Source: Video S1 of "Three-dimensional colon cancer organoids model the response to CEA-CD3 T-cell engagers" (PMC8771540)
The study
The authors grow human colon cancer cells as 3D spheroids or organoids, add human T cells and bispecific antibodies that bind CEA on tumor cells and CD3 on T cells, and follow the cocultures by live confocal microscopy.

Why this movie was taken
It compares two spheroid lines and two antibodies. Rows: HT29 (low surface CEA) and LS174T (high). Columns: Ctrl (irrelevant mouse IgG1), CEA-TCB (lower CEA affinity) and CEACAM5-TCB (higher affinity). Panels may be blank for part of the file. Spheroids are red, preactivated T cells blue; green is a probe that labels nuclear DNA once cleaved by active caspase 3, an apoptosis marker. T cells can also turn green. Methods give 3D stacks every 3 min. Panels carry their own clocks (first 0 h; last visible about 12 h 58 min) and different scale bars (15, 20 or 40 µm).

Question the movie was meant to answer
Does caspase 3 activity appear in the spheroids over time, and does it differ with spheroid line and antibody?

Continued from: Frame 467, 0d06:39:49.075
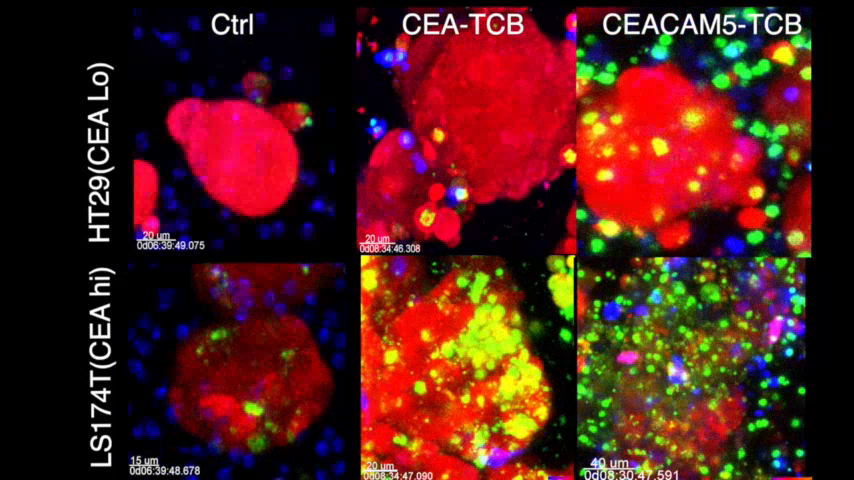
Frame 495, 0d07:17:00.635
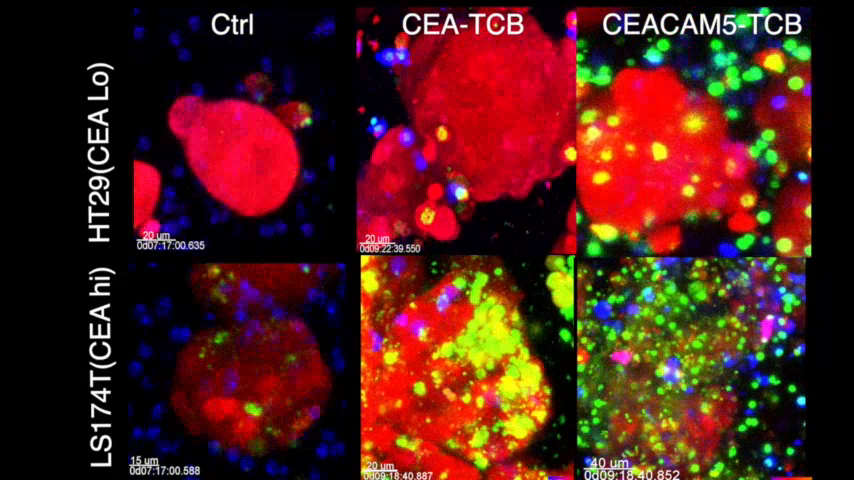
T cells on the LS174T tumor with CEA-TCB move from the dying lobe back onto less affected tissue, again without a visible burst of killing. Over about 44 minutes on that panel's clock, the T cell at the lobe's lower tip leaves, T-cell signal appears briefly nearer the middle and at the outer rim, and several T cells, some elongated, end up on the less affected side. These may be the same cells travelling or different ones arriving. Caspase 3-positive nuclei keep their pattern, so repeated visits are not extending death at a visible rate.

In HT29 with CEA-TCB, the T cell among the junction cells stays for another 48 minutes, while both main masses remain negative. This fits weak triggering at low CEA, or tumor resistance. In HT29 with CEACAM5-TCB, the central positive spot persists while others shift around it, and more round positive cells gather outside.

In LS174T with CEACAM5-TCB, caspase activity spreads on. Positive bodies increase modestly, and diffuse signal now covers much of the lower lobe as well; dying cells out of focus or material released from them could both give it. In the LS174T control, T-cell signal spreads over the tumor without a caspase rise, and the HT29 control stays intact.

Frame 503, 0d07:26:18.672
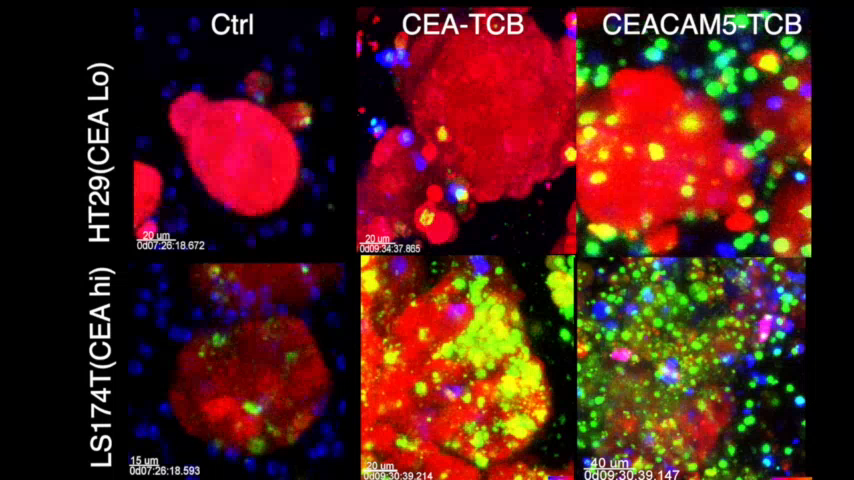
T cells on the LS174T tumor with CEA-TCB disperse again, with no visible new killing. Over 12 minutes on that panel's clock, the group on the less affected side breaks up, and compact T-cell signal then lies at the dying lobe's upper tip, along its inner border and in the middle of the tumor. It stays near these sites for about four minutes, too briefly to separate engagement from a pause in crawling. Caspase 3-positive nuclei keep their pattern, and any hits delivered now would probably need longer to show.

In HT29 with CEA-TCB, the T cell and caspase-positive junction cells stay put beside negative main masses. In HT29 with CEACAM5-TCB, the central positive spot persists while smaller ones toward one flank shift slightly. On LS174T with CEACAM5-TCB, T-cell signal stays over the tumor centre without a clear caspase rise.

T cells rearrange between the LS174T control masses, again without a caspase rise. The HT29 control returns intact after another imaging dropout.

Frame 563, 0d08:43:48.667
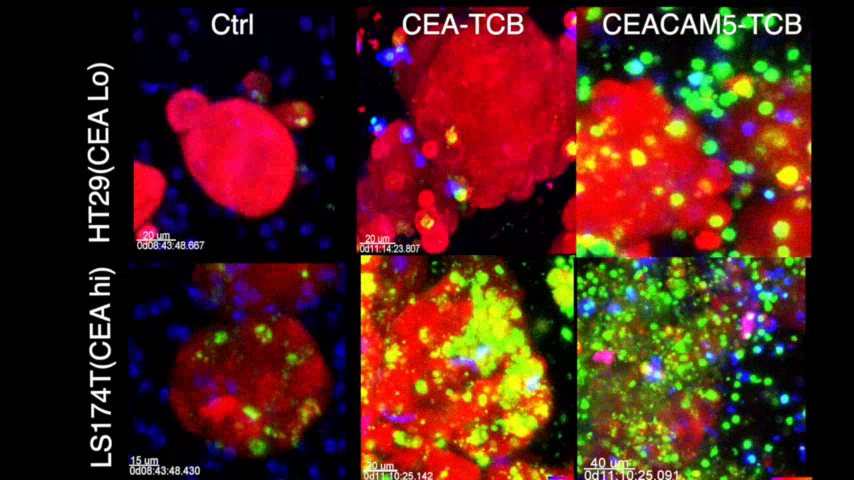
The LS174T control now shows a small real rise in caspase activity. Over about 77 minutes, positive nuclei brighten or appear near the tumor's upper edge and along one lower flank, and the flank signal persists. T cells stay mostly outside, so this is probably spontaneous or culture-related death, although unbridged killing cannot be excluded. That background means small rises elsewhere cannot be credited to antibody alone.

On LS174T with CEA-TCB, T-cell signal returns to the dying lobe, lingers at its outer rim over much of 100 minutes, and ends both there and mid-lobe, while a thin, stretched T cell crosses the less affected side. That side now gains scattered caspase-positive nuclei, its positive area growing by about a quarter, so death spreads slowly there without forming a second focus.

In HT29 with CEACAM5-TCB, caspase signal rises over the tumor around the persistent central spot. Beside it, scattered positive cells draw into a tighter cluster, which fits adhesive T cells, though the tissue is drifting and a second tumor mass comes into view.

LS174T with CEACAM5-TCB still gains positive bodies, more slowly than before. HT29 with CEA-TCB remains largely negative, and the HT29 control holds steady.

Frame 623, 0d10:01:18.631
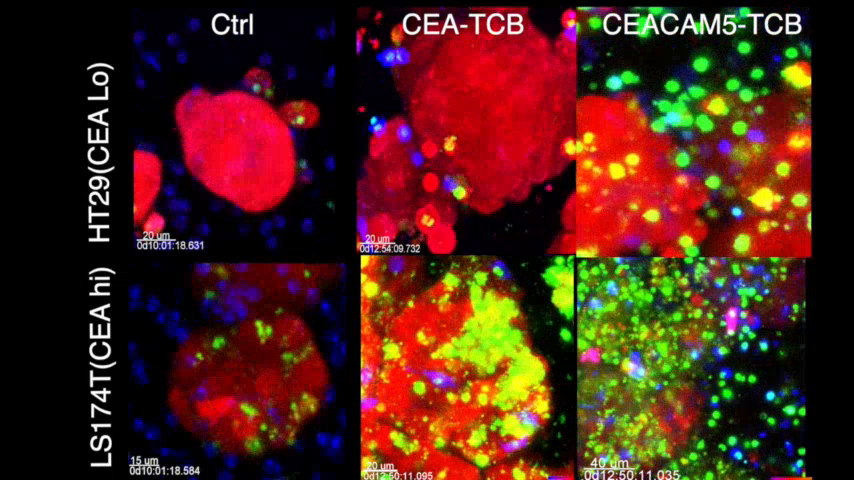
Low-CEA HT29 with CEACAM5-TCB continues its moderate caspase 3 rise within the tumor outline. As the tissue drifts partly out of view, a second positive spot comes to lie beside the persistent central one, and a small group near the upper flank brightens and stays; positive bodies near the central spot go from about 10 to nearly 20. Staying with the tumor favours dying tumor cells, perhaps because higher affinity compensates for scarce CEA, but attached positive T cells remain possible. The outside cluster loosens, so its adhesion was not lasting. HT29 with CEA-TCB remains largely negative despite its T cell at the junction.

On LS174T with CEA-TCB, T cells leave mid-lobe and appear at the lower rim and on less affected tissue. Caspase signal looks more continuous where they had been, partly because they no longer cover it, and the less affected side gains a little more.

In the HT29 control, a rounded bud flattens into the main spheroid, perhaps by fusion, although rotation could look similar; that spheroid stays caspase-negative. The LS174T control keeps its background death. In LS174T with CEACAM5-TCB the rise slows toward a plateau, with positive bodies already over much of the tumor.

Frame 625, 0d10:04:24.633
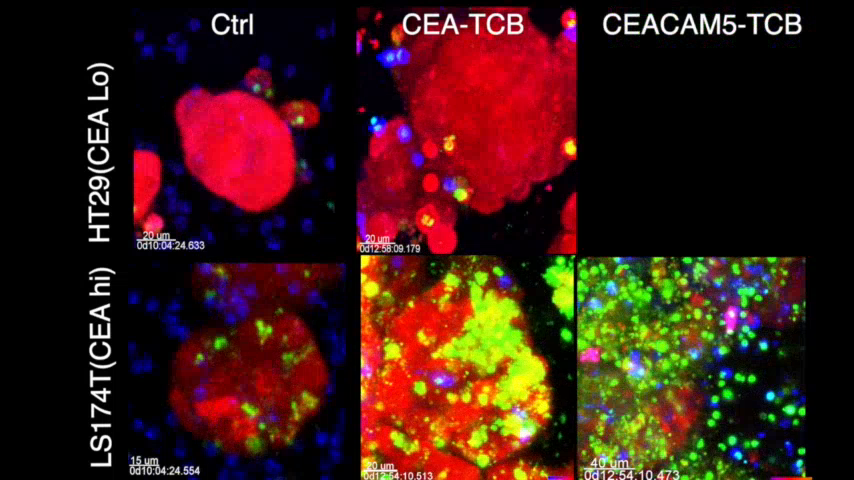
T cells on the LS174T tumor with CEA-TCB keep moving, but these four minutes bring no visible new killing. The thin, stretched T cell on the less affected side gathers into a compact body, and T-cell signal at the lower rim lessens while more appears higher, over the caspase 3-positive lobe. Compacting could be a pause to engage a target, yet similar roundings earlier ended in renewed crawling. Positive nuclei keep their pattern.

In HT29 with CEA-TCB, the T cell stays against its caspase-positive neighbour at the loose junction while both main masses remain negative, so close to 13 hours of coculture have produced no broad killing there. LS174T with CEACAM5-TCB and both controls hold steady.

The HT29 panel with CEACAM5-TCB is blank, most likely because its sequence has ended. Caspase signal there had built up gradually through the recording; how much of it was tumor death and how much attached positive T cells stays unresolved.

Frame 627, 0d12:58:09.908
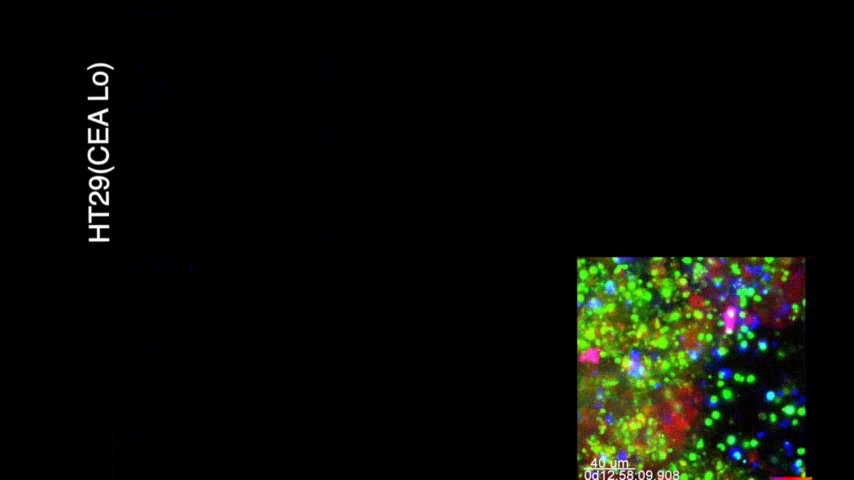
In LS174T with CEACAM5-TCB, the only panel still running, tumor and T cells barely change over these last four minutes. Many caspase 3-positive bodies lie over the patchy tumor, and round positive cells surround it. Many T-cell-labelled bodies outside the tumor also carry caspase signal, so caspase activity probably includes T cells, perhaps dying after strong activation, as well as tumor cells. The tumor-labelled signal is strongest in patches with fewer positive bodies, which may be surviving tissue. This state is the end of a long, gradual rise: positive bodies over the tumor went from about 10 to about 120, and tumor label over the lower lobe fell by about a third.

The other panels are blank because their sequences have ended, so their loss is not biological. Across the movie, killing in LS174T with CEA-TCB was early and focal, then kept filling in more slowly. HT29 stayed largely negative with CEA-TCB and showed a moderate, gradual rise with CEACAM5-TCB. That fits killing that depends on CEA density, but one field per condition and differing magnifications and starting signals leave the effect of antibody affinity unsettled.

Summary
CEA-CD3 antibodies bridge T cells to tumor cells; in other systems the T cells then deliver granzymes that activate caspase 3. At 0 h the spheroids were cohesive, though LS174T with CEA-TCB already held positive nuclei. There, death concentrated in one lobe over about 90 minutes, where the positive area rose from about 11% to 26%, then kept growing at a slowing rate to about 57% by 9 h 18 min and 62% at the end on that panel's clock. Neighbouring tissue followed late and less, from about 6% to 24%.

In LS174T with CEACAM5-TCB the rise was slower but longer. Positive bodies over the tumor went from about 10 to 40 by 3 h 35 min, about 100 by 9 h 18 min and about 120 by 12 h 50 min, on a growing diffuse signal, while tumor label over the lower lobe fell by about a third. HT29 with CEACAM5-TCB gained positive spots within its outline gradually, from about 5 to 20; that panel shows no clock. HT29 with CEA-TCB stayed largely negative beyond loose junction cells. Controls stayed cohesive, with only slight, late background death in LS174T. T cells kept moving, mostly without visible immediate killing.

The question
Partly answered. Caspase 3 activity appears over time and differs between conditions. It rises strongly in LS174T with both antibodies, early and focally with CEA-TCB and later and more diffusely with CEACAM5-TCB. HT29 shows a moderate, scattered rise with CEACAM5-TCB and little with CEA-TCB, against quiet controls. This fits dependence on CEA level, as reported for CEA-TCB in patient organoids (PMC6463631), with higher affinity perhaps helping when CEA is low; reported monovalent affinities are 16 nM for CEA-TCB and 0.09 nM for CEACAM5-TCB (PMC8705663). The antibodies cannot be ranked securely: there is one field per condition, scales, frame intervals, displays and starting signals differ, and some positive cells are probably T cells.

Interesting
First, around both CEACAM5-TCB spheroids most T-cell-labelled bodies outside the tumor come to carry caspase signal (about 1 of 23 at the start and 22 of 31 late for LS174T), against at most 1 at any time in the controls. In the authors' organoid movie, T cells around the strongly caspase-positive 53436 organoid with the same antibody stayed almost all negative, so this is not an automatic result of the antibody or of nearby death. Activation-induced T-cell death or sublethal caspase activity could explain it. I am fairly sure of the difference, less of the cell identity. Track labelled T cells with a viability dye, with and without tumor or Fas blockade.

Second, LS174T death with CEA-TCB starts in one lobe and reaches neighbouring tissue only slowly, although T cells visit both. CEA may vary locally, or early hits may sensitise neighbours; in other solid tumor cells, several sublethal hits within about 50 minutes of each other add up to death (PMC8410835). The focal pattern is clear in this one spheroid; its cause is a guess. Map surface CEA before treatment and image T-cell calcium and perforin-deficient T cells.

Third, with CEA-TCB, T-cell signal sits beside the HT29 junction cells from the first frame to nearly 13 h, yet both main masses remain negative. Weak triggering, granzyme resistance or an inactive T cell could explain this; I am moderately sure of the persistence. Raise CEA expression in HT29, and measure T-cell degranulation.

